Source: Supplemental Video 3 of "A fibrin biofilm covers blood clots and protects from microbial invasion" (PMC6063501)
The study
The authors examine how the outer face of a blood clot is built where the clotting liquid meets air, using human blood, plasma and purified fibrinogen, and mouse wounds.

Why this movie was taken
It follows clotting live in a drop of human platelet-poor plasma, diluted by half, with 5 mM calcium chloride, after clotting is started with tissue factor (5 pM); other movies use thrombin. Green is Alexa Fluor 488-labelled fibrinogen (25 µg/ml) added to the plasma; it reports fibrinogen and the fibrin made from it, and does not by itself tell the two apart. Single panel: a 3D rendering of laser scanning confocal stacks at the edge of the drop (40x oil objective, fully hydrated). The drawn axes give a volume of about 210 x 210 x 20 µm. Methods state stacks of 29 slices, 0.7 µm apart, every 60 s; the movie has 364 frames, so how frames map onto stacks is unsure. The printed clock runs from 1 to 3,600 s. The air-liquid interface is not labelled.

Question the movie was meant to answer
Where and when does labelled fibrin(ogen) appear in the imaged volume after tissue factor is added, and what form does it take at the air-liquid interface and in the liquid beneath?

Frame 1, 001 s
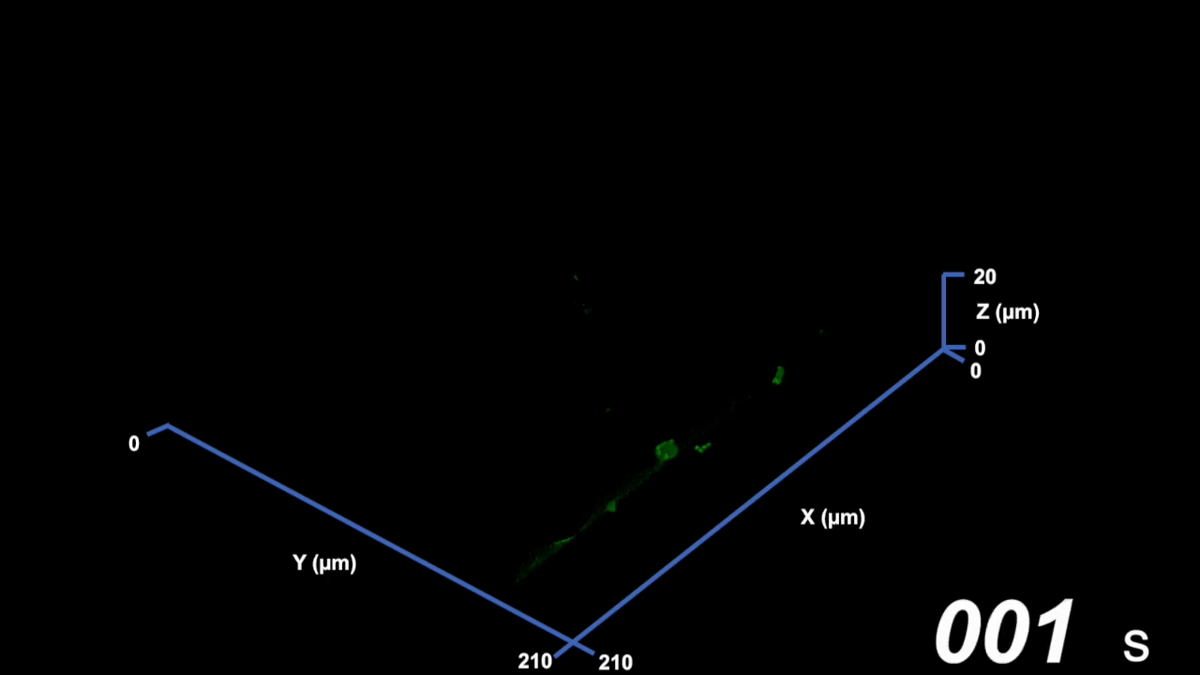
Human plasma, almost free of platelets, is about to clot at the edge of a drop, where the liquid meets air. Tissue factor binds factor VIIa and, with calcium, leads to factor Xa and then thrombin. Thrombin clips fibrinopeptides from fibrinogen, and the resulting monomers assemble into protofibrils and then branching fibres, which factor XIIIa normally crosslinks. At a dose as low as 5 pM, with few platelet membranes to support the reactions, plasma usually shows a lag of minutes before the thrombin burst. Fibrinogen is also surface-active and can adsorb at an air-liquid boundary, so the experiment asks whether fibrin(ogen) takes a different form there than in the liquid beneath.

At 1 s the plasma shows no fibre network. The liquid should already contain dissolved labelled fibrinogen, but it looks dark, so the soluble pool is probably too dilute and even to show at this display setting. Labelled protein is concentrated in a faint, narrow, discontinuous band, probably fibrinogen adsorbed along the drop's edge, although the interface is unmarked and early fibrin cannot be excluded. A few compact clumps, the largest roughly 10 µm across, lie on or near it. Their presence this early suggests pre-existing protein aggregates or label bound to residual platelets or debris, rather than new clot.

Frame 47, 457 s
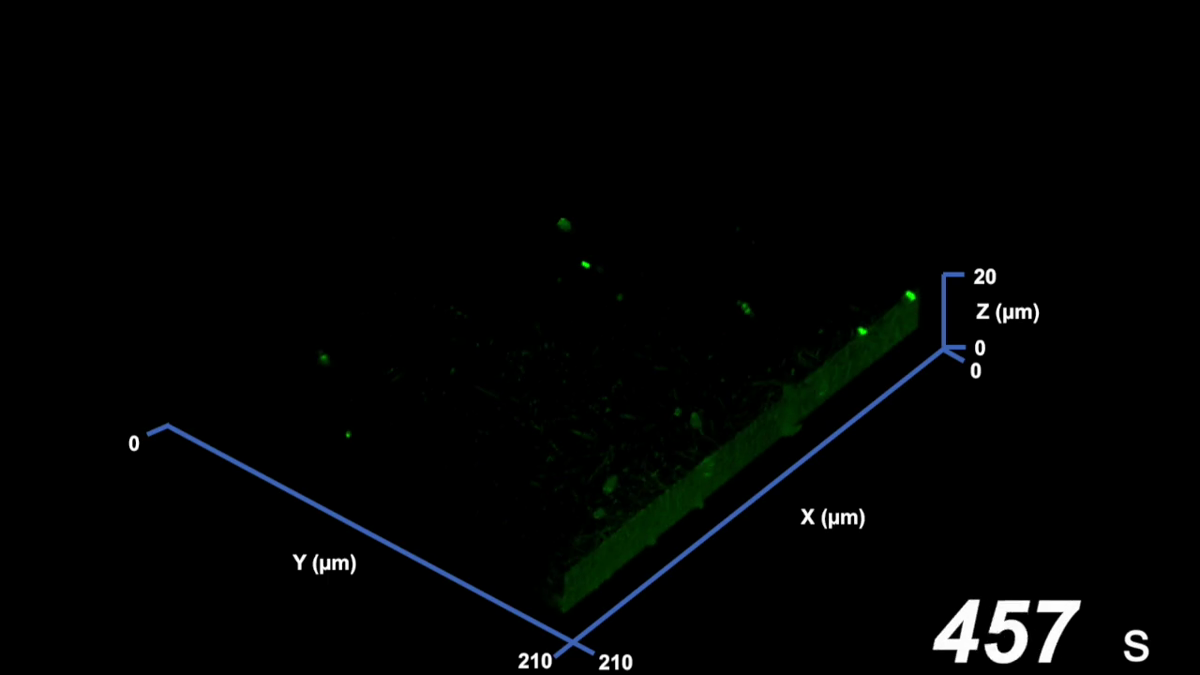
The plasma builds labelled protein at its edge first and polymerises visibly in the liquid later, while the edge itself moves outward. Through the scan at 209 s it shows no fibres: particles change position between scans, as expected in unset liquid, and more clumps gather along the edge, probably carried there and captured. A row of dots at 70 s, probably one aggregate caught in successive optical slices, runs roughly at right angles to the edge and suggests such a flow. At 279 s a smooth, continuous sheet lines the whole edge, several times brighter than the band it replaces, with clumps embedded in it. Adsorption probably concentrates fibrinogen there, so the first thrombin could convert it to fibrin early; further fibrinogen adsorption alone could also contribute.

The edge advances about 20 µm by 279 s, then slows to 2 µm or less per scan, carrying the sheet and its particles along. A speck in the field stays fixed throughout, so this is probably the drop spreading rather than the field drifting. The sheet may help to hold the edge, though setting liquid could do the same.

By the scan at 417 s many short, separate fibres appear in the liquid, mostly near the sheet, which itself brightens. This strongly suggests that thrombin is now driving assembly in the bulk, although no connected network is visible yet.

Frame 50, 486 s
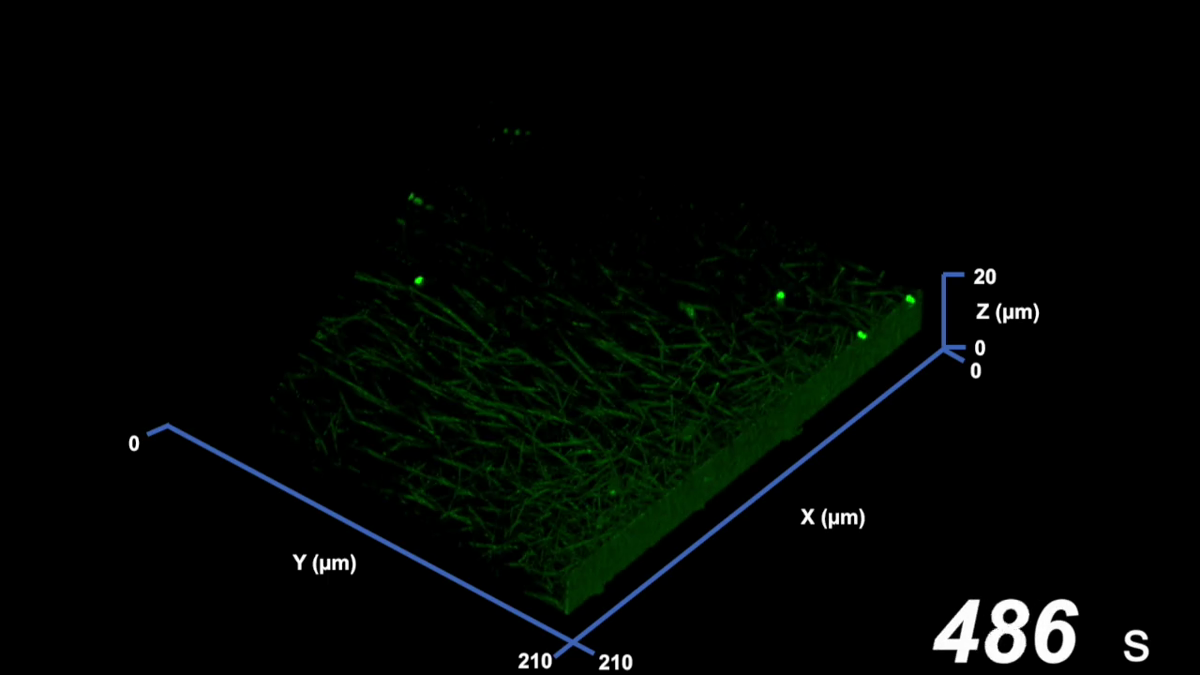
Thrombin-driven polymerisation now sweeps through the liquid. The scattered short fibres of 457 s give way to a dense meshwork of fibres, tens of micrometres long, which cross and probably branch. Protofibrils are likely lengthening and bundling as thrombin makes more monomer. The volume is rescanned only about every 70 s, so this growth probably took longer than the apparent single step at 486 s.

Fibrin is densest beside the edge sheet, where fibres cross at all angles and some reach the sheet. Farther in, longer fibres run roughly parallel to one another and nearly at right angles to the edge, and the most distant liquid has few. Early assembly near the sheet could explain the gradient, while flow toward or away from the edge in the setting drop may have aligned the inner fibres. Several particles in the liquid are displaced or gone since the last scan, so it was still mobile, whereas two clumps on the sheet stay attached as it moves outward by a further 1 to 2 µm. The sheet remains smooth and continuous, a form distinct from the fibrous bulk, and is already close to the brightness at which it levels off.

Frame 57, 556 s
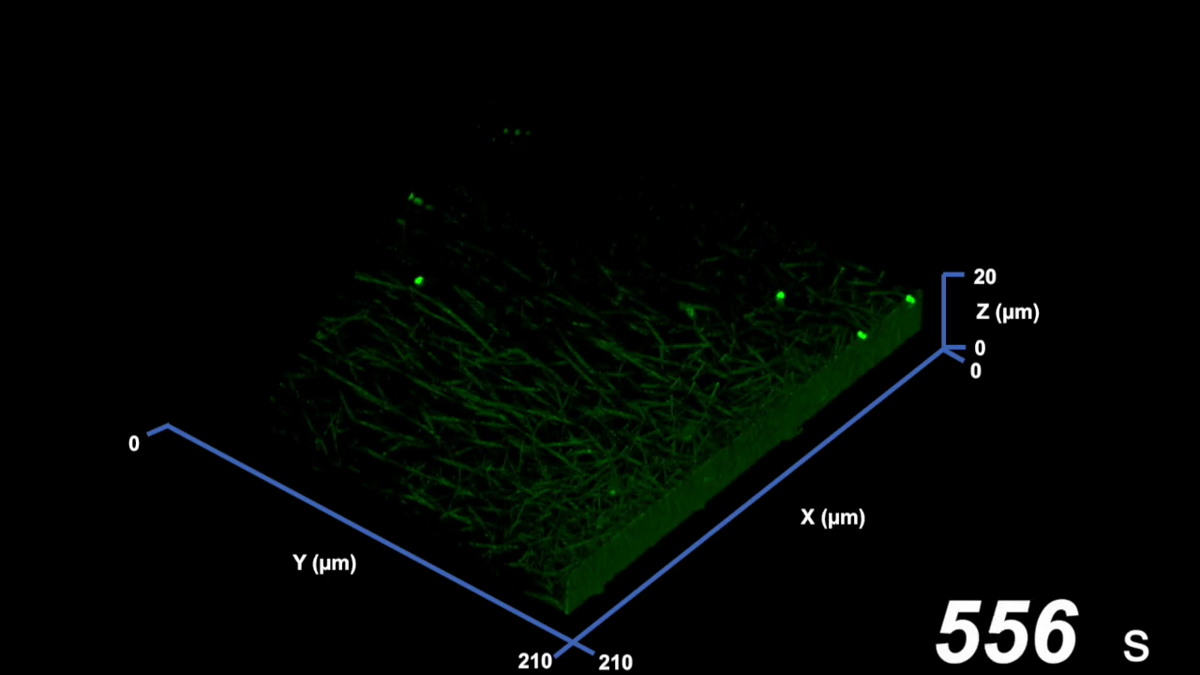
The clot shows no visible change over these 70 s. Each fibre, the edge sheet and even the loose-looking particles in the liquid keep the same position and brightness from 486 to 556 s. So exact a match, just after particles were still shifting between scans, most likely means that one confocal stack is being shown throughout, so it cannot show that polymerisation has paused or that the plasma has fully gelled.

Underneath, thrombin is probably still converting fibrinogen, with fibres thickening and factor XIIIa beginning to crosslink them, but none of this can be read here. A truly set gel would also hold its fibres and trapped particles still; the next scan can test that, by showing whether these same fibres stay in place while new fibrin fills the sparse inner region.

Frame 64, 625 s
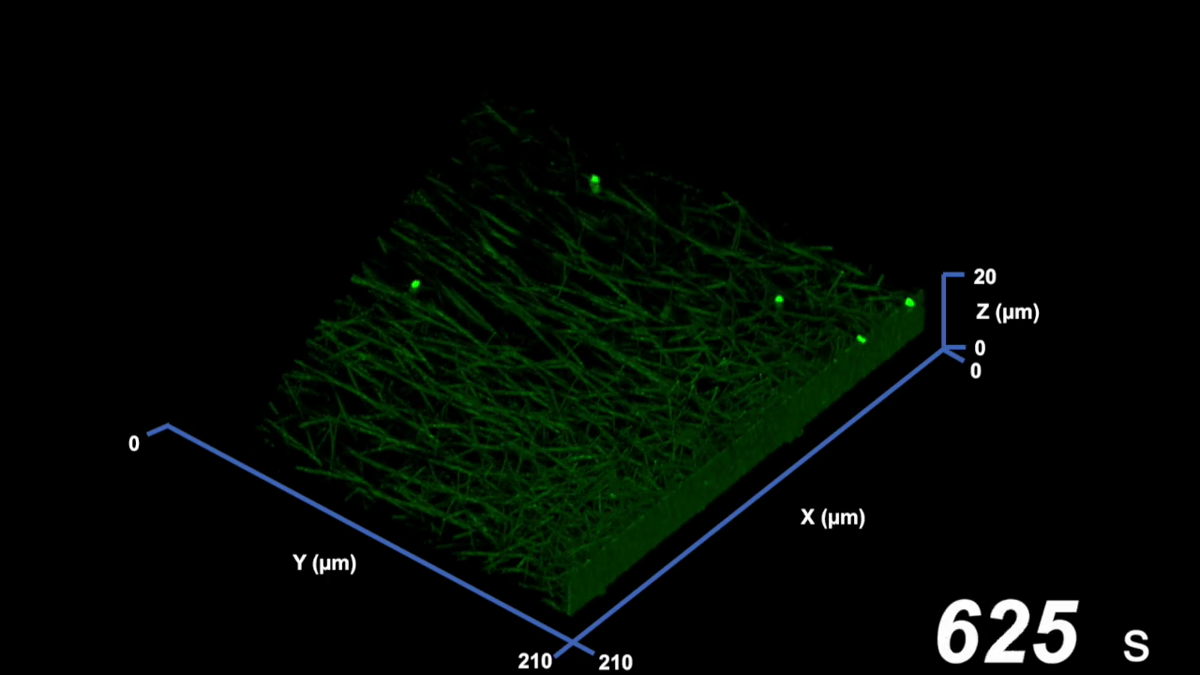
Fibrin now spans the drop, as polymerisation reaches the inner liquid that was nearly empty of fibres. In a single step by 566 s, long fibres fill that region and the mesh nearer the edge becomes denser, so thrombin was active throughout the apparent pause. Nothing changes afterwards to 625 s, again probably one stack being redisplayed.

This scan supports local gelation. Recognisable fibres and the bright particles among them keep their relative positions, apart from a small shared shift that could be drift or slight settling. In the sparse inner liquid, by contrast, the earlier clumps are gone and another has appeared, so it was still mobile until the new fibres formed. Setting therefore probably progressed inward from the edge.

The inner fibres remain more parallel and more widely spaced than the crossing mesh beside the sheet, consistent with assembly in moving liquid, though tension in the gel could also align them. The sheet stays continuous and changes little, so most visible growth is now in the bulk.

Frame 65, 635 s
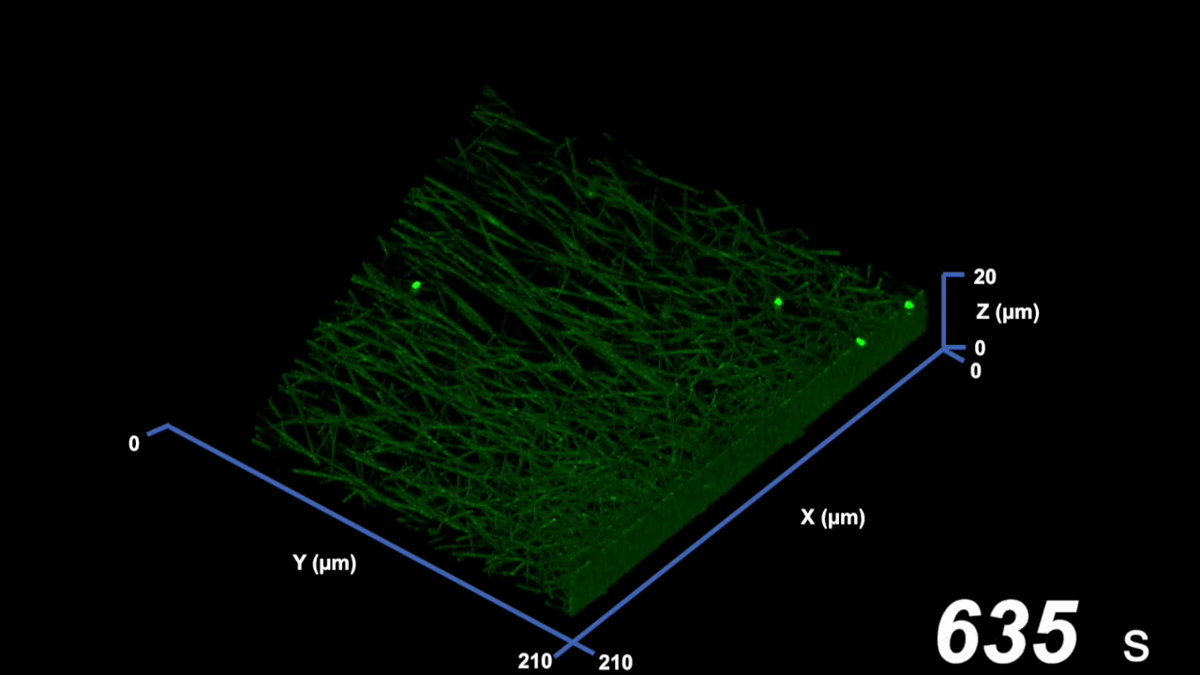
Fibrin growth in the bulk now mainly fills in and reinforces a scaffold that is already laid down. In the new scan, fibres recognisable from 625 s keep their course and crossings, including the long bundles beside the trapped inner particle, but look brighter and more continuous, and the labelled signal of the whole volume rises by almost a third. Thrombin is probably still supplying monomer, and protofibrils are joining existing fibres side by side. New fibres also extend faintly into the innermost region as far as its far corner, leaving a few elongated gaps between the aligned bundles.

Fibres and particles near the sheet shift outward with it, by roughly 1 µm, but those farther in move only about a third as far. The network therefore keeps its connections and is slightly stretched as the edge creeps on, as expected of a soft, newly set gel. The clump farthest inward is gone, however, leaving only a dim patch nearby. It may have left the imaged depth, so setting there was probably incomplete even after the first fibres formed, later than I inferred.

The edge sheet remains continuous and changes little, in contrast to the still-growing bulk.

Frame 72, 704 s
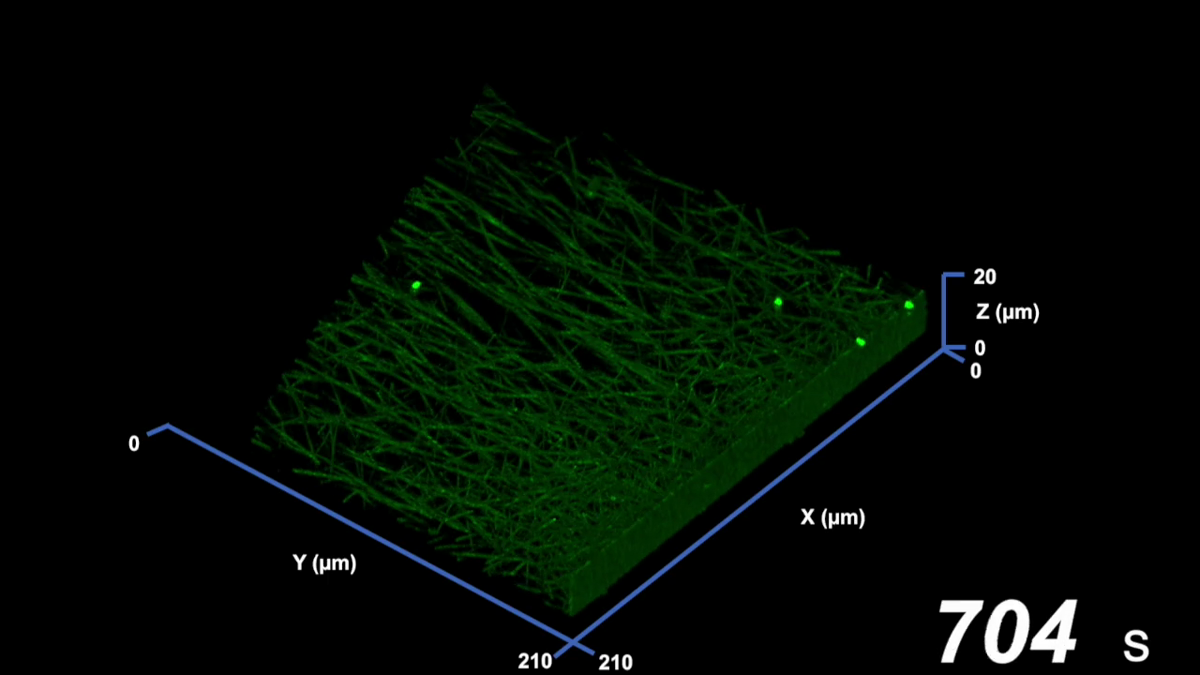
The clot shows no visible change from 635 to 704 s. Every fibre, gap and trapped particle, as well as the edge sheet, looks the same throughout, so this is most likely one confocal stack redisplayed, as in the earlier pauses. It therefore adds no evidence that the gel has set or that fibrin growth has ended. New scans appear about every 70 to 80 s on the printed clock, so growth between them is only coarsely timed.

Underneath, thrombin is probably still converting the remaining fibrinogen, with monomer joining existing fibres and factor XIIIa crosslinking them, though crosslinks would be invisible with this label. The next scan can show whether the fibres keep brightening along fixed paths, which would favour reinforcement of a set scaffold, and whether the gaps between the innermost bundles fill or persist as pores.

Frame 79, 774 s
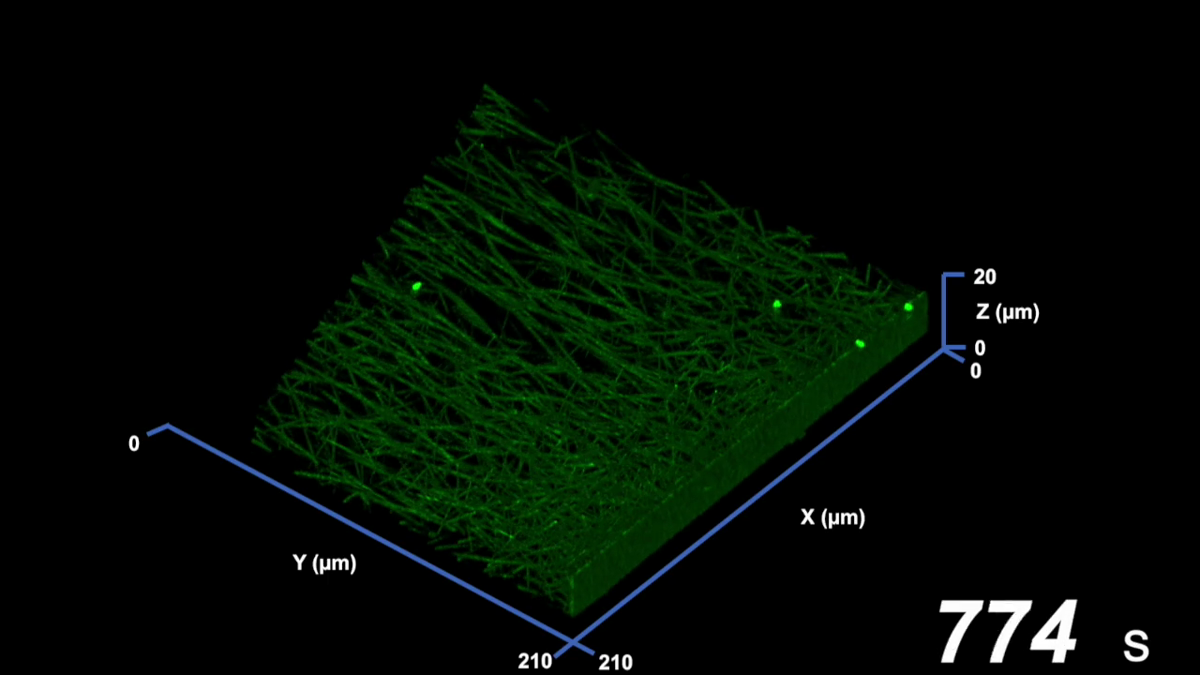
The bulk clot now reinforces its existing scaffold rather than building a new one. In the single new scan, at 714 s, recognisable fibres keep their paths and crossings but look somewhat brighter and more continuous, most clearly toward the innermost corner and along the mesh margins. Thrombin-made monomer is probably still adding to existing fibres, although drift bringing more of them into the imaged depth could contribute. The elongated gaps between the inner bundles persist, so they are beginning to look like pores of a set network.

The trapped particles stay in the network, but the mesh and particles near the sheet again move outward more than those farther in, by just under 1 µm against a small fraction of that. The gel is thus connected yet still yielding near the edge, whose advance is slowing. The sheet remains continuous, with a sharper, dotted upper rim that also runs down its near end, so it probably marks where the scanned volume cuts the sheet. From 714 to 774 s nothing more changes, again probably one redisplayed stack. Growth appears to be slowing across scans, with about 16% more labelled signal here against almost a third in the scan before, but has not demonstrably stopped.

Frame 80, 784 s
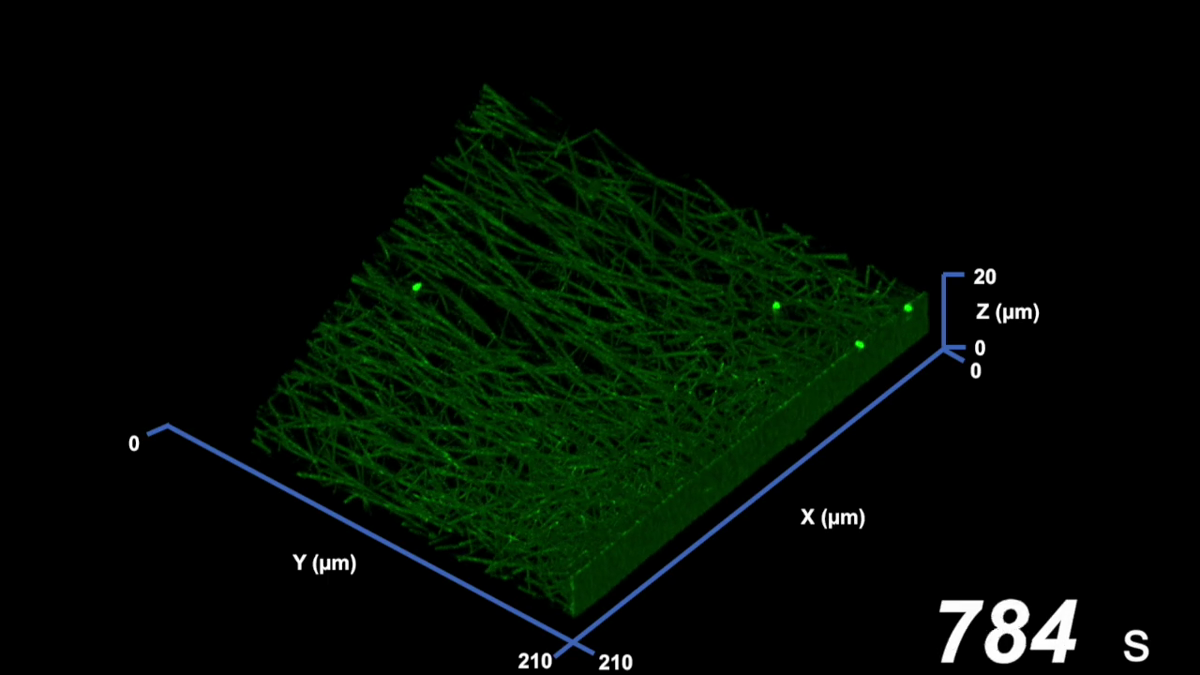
The fibrin clot keeps reinforcing its existing scaffold, by a smaller step of about 9% in labelled signal. In this new scan the recognisable long inner bundles and the crossing mesh beside the sheet keep their paths but look slightly brighter and more filled in, most clearly near the edge and along the inner margins. Thrombin-made monomer is probably still adding to the sides of existing fibres. A slight shift of the gel in depth, which would bring other fibres into view, could explain part of the gain, particularly the altered fibre ends at the margins.

All four trapped particles stay in the network. Those near the sheet still move outward a little, by under half a micrometre, while the innermost hardly moves, so the gel's slow deformation near the edge is dying away. The main gaps between inner bundles stay open, consistent with lasting pores. The edge sheet remains continuous and no brighter than before, with its dotted rim unchanged, so it still differs in form from the fibrous bulk. Shrinking gains like this suggest that most visible assembly is over, possibly because fibrinogen is running low, though depletion cannot be measured here.

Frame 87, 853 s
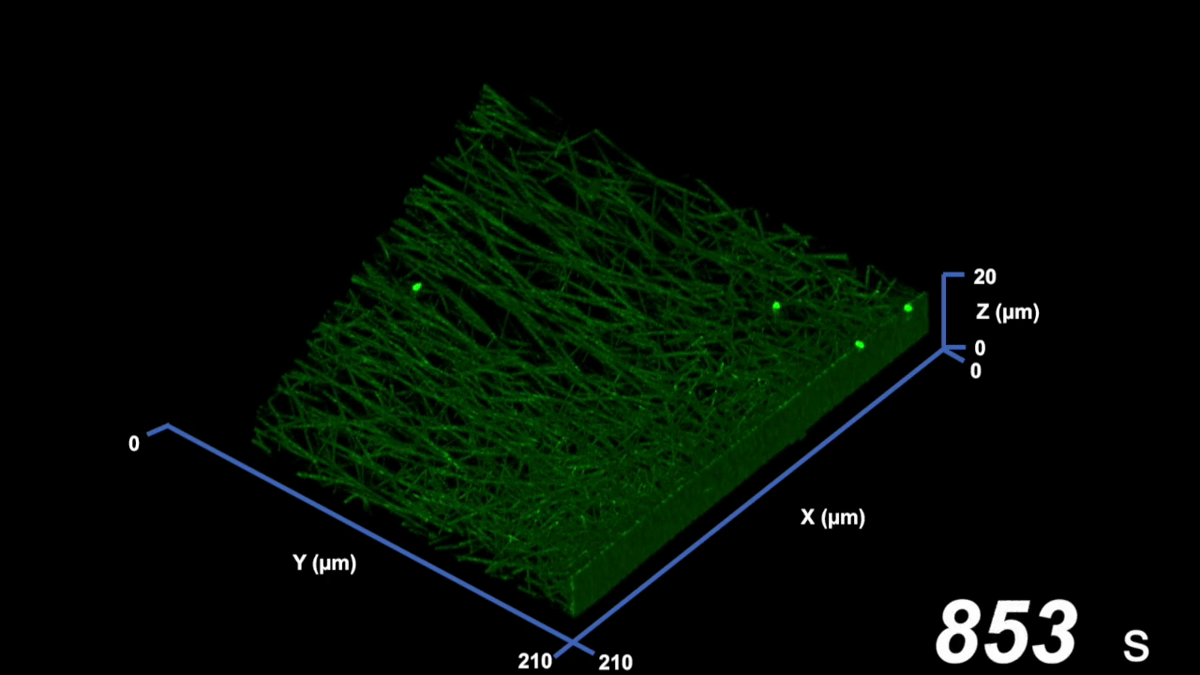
The clot shows no visible change from 784 to 853 s: the aligned inner bundles, the pores between them, the crossing mesh near the edge, the continuous sheet and all four trapped particles keep the same place and brightness. Scans have been replaced about every 70 to 80 s, so this is most likely one stack redisplayed, with the next due almost immediately. The stillness therefore adds no evidence that the gel has set or that fibrinogen has run out. The case for a set gel still rests on fibres and trapped particles keeping their arrangement between earlier scans.

Underneath, any remaining thrombin is probably adding the last monomers to existing fibres, while factor XIIIa crosslinks them and stiffens the network without changing this label. If the next scan again shows only a slight gain along the same paths, that would support a plateau in visible assembly.

